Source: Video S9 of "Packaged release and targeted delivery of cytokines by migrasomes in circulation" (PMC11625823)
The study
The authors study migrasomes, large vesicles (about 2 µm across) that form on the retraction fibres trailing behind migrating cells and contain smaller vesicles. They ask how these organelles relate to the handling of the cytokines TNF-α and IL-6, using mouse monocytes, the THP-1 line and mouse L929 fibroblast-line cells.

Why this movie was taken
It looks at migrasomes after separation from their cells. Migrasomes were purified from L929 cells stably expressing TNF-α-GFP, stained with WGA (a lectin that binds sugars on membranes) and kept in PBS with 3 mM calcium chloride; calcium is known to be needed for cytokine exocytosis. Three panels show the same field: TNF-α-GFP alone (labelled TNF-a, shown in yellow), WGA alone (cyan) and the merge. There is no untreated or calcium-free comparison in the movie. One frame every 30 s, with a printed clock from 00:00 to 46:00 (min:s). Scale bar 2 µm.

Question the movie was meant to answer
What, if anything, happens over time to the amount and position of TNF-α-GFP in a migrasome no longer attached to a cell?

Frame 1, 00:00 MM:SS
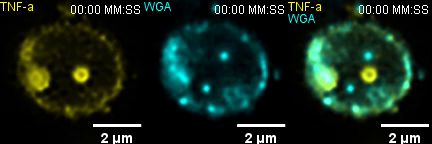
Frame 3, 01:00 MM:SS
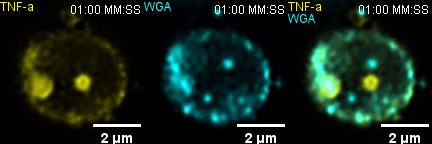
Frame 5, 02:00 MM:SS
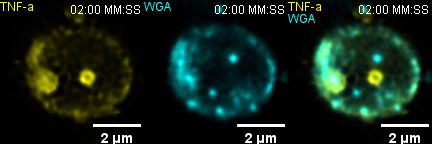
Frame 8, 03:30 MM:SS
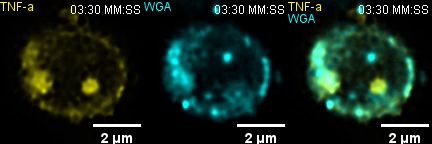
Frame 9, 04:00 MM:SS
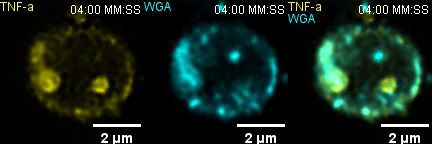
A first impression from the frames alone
WGA lies on some internal membranes, so they may be open to the bath or the limiting membrane may be permeable. Seen: WGA marks puncta and mesh that appear internal in this slice from the first frame, while the TNF-α vesicle has little. Known: WGA is a protein lectin that should not cross an intact membrane, and the background says the migrasomes were stained after purification. Inference: these structures may be invaginations continuous with the outside, lie on the surface above or below the plane, or sit in a migrasome that leaks. If the interior is reachable by lectin, bath calcium could reach it too, which would undercut the explanation that an intact membrane shields the vesicles from calcium.

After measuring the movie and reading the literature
Lectin-stained spots inside a detached migrasome
In one optical slice of one purified migrasome, a lectin that should not cross membranes marks two spots and a patch that look internal but not the TNF-α vesicle; whether any of them is open to the bath was not tested, and a general leak would not by itself explain the pattern.

Wheat germ agglutinin stains only sugars it can touch. The tests that would show what it touched here, a z-stack, an impermeant dextran or a quencher, are absent from this movie. What follows is one migrasome in one plane.

The first reader's observation holds. Two WGA puncta and a mesh look internal. The longer-lived punctum lies 1.34 µm inside the outline at the start and lasts all 93 frames; the other fades in frames 8-9. Both are as sharp as the rim. The one TNF-α vesicle that could be measured has no WGA above its surroundings (0.15 ± 0.84 counts).

The structures are not of one kind. Both puncta are almost free of TNF-α-GFP (TNF/WGA about 0.01), while 12 of 13 rim peaks lie between 0.2 and 0.55. The mesh, at 0.25, falls within the rim range; an earlier reading that it lacked TNF came from a contaminated background and is withdrawn. The mesh may therefore be a fold or grazing view of the limiting membrane. The puncta are something else: attached bodies, pockets or internal bodies. The long-lived punctum is as immobile as the rim, but the short-lived one moved more in the few frames available, and only one comparable particle outside the migrasome could be measured. Their sharpness argues against a position far out of plane.

A general leak is not the natural reading. By established topology, sugars on a secretory vesicle face its lumen. A hole in the outer membrane alone would leave an intact vesicle unstained, so a leak does not explain stained internal vesicles, and the unstained TNF-α vesicle does not exclude a leak. The lumen shows no filling, but free dye is below the display floor. CPQ is retained for 24 h in serum migrasomes (Fig. S5c), a different preparation. Calcium entry is therefore inferred twice over, and the shielding explanation it would undercut was not found in the paper passages read.

One event deserves a follow-up. The vesicle moves about 0.6 µm onto the mesh by frame 9 and dims. TNF excess in mesh beyond it later rises from 15.1 to 25.6, in 186 of 207 pixels, while the lumen falls. The rise is delayed, and WGA rises too, so a focus change is not excluded. It is one vesicle.

Fig. S5a prints the puncta without comment. WGA labelling of L929 migrasomes is known (PMC6389894), as is migrasome leakage. This is an ordinary caution about lectin access; the cause of the staining is untested.

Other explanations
1. Limiting membrane generally permeable to WGA (about 10%). For: migrasome leakage is described; trypsin, pelleting and gradient spins could cause damage. Against: topology; no lumen filling seen, a weak test because free dye is below the display floor. The vesicle's lack of WGA does not refute it; it shows only that the vesicle's own lumen is sealed or WGA-poor. In the paper CPQ stays with serum migrasomes for 24 h (1.00 to 1.05; Fig. S5c), and biotin pull-down of migrasome IL-6 and CPQ is 0.07 and 0.01 (Fig. S1g); both are other preparations.
2. Internal vesicles with both membranes breached, or cytosolic WGA ligands reached through damage (about 20%). For: the puncta are sharp and TNF-poor. Untested.
3. Lectin enclosed before isolation (about 5%). WGA is endocytosed by cells within 1 h. Against: the legend lists WGA staining after purification.
4. Deconvolution or focus effect creates the internal look (about 10%). Deconvolution is in the Methods; dark halos surround A late. Against a pure artefact: A persists for 93 frames.
5. Channel bleed-through: rejected, A has WGA without TNF and V has TNF without WGA.

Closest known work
Nearest: PMC6389894 (opened): WGA labels live L929 migrasomes and is endocytosed by cells within 1 h. Same probe and cell line; migrasomes there were attached, and internal structures of isolated ones are not discussed.
PMC9786993 (passages): migrasomes may rupture or leak; intraluminal vesicles of unknown origin. No lectin-access test.
PMC11291916 (passages): carriers fuse with the migrasome membrane by SNAREs; calcium signals in the migrasome lumen of living cells.
PMC11473597 (passages): release by exocytosis or leakage. PMC11103717 (passages): WGA protocols and focal stability. PMC11081009 (passages): leakage assumed in earlier work.
Left as new: only the description, in one migrasome, of two lectin-rich, TNF-poor internal-looking puncta and of TNF rising in a lectin-rich mesh after a vesicle reaches it. Not found in the papers read.

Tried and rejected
Withdrawn: mesh free of TNF, and the ratios of a check based on a core that included the TNF vesicle (corrected). Withdrawn: several outside particles as support; only one was measured. Discarded: far-mesh/rim ratio of a check (fixed rim mask on a shrinking outline) and the lumen control at (68,72) in a check, which included the vesicle (50 to 12). Vesicle gaining WGA as a sign of opening: rejected, it moves onto mesh that already had WGA about 70. First vesicle tracks jumped around the ring, replaced by centroids. B's track after frame 9 joins a rim punctum and was not used. A saturates, so late width and integral fits are unreliable.

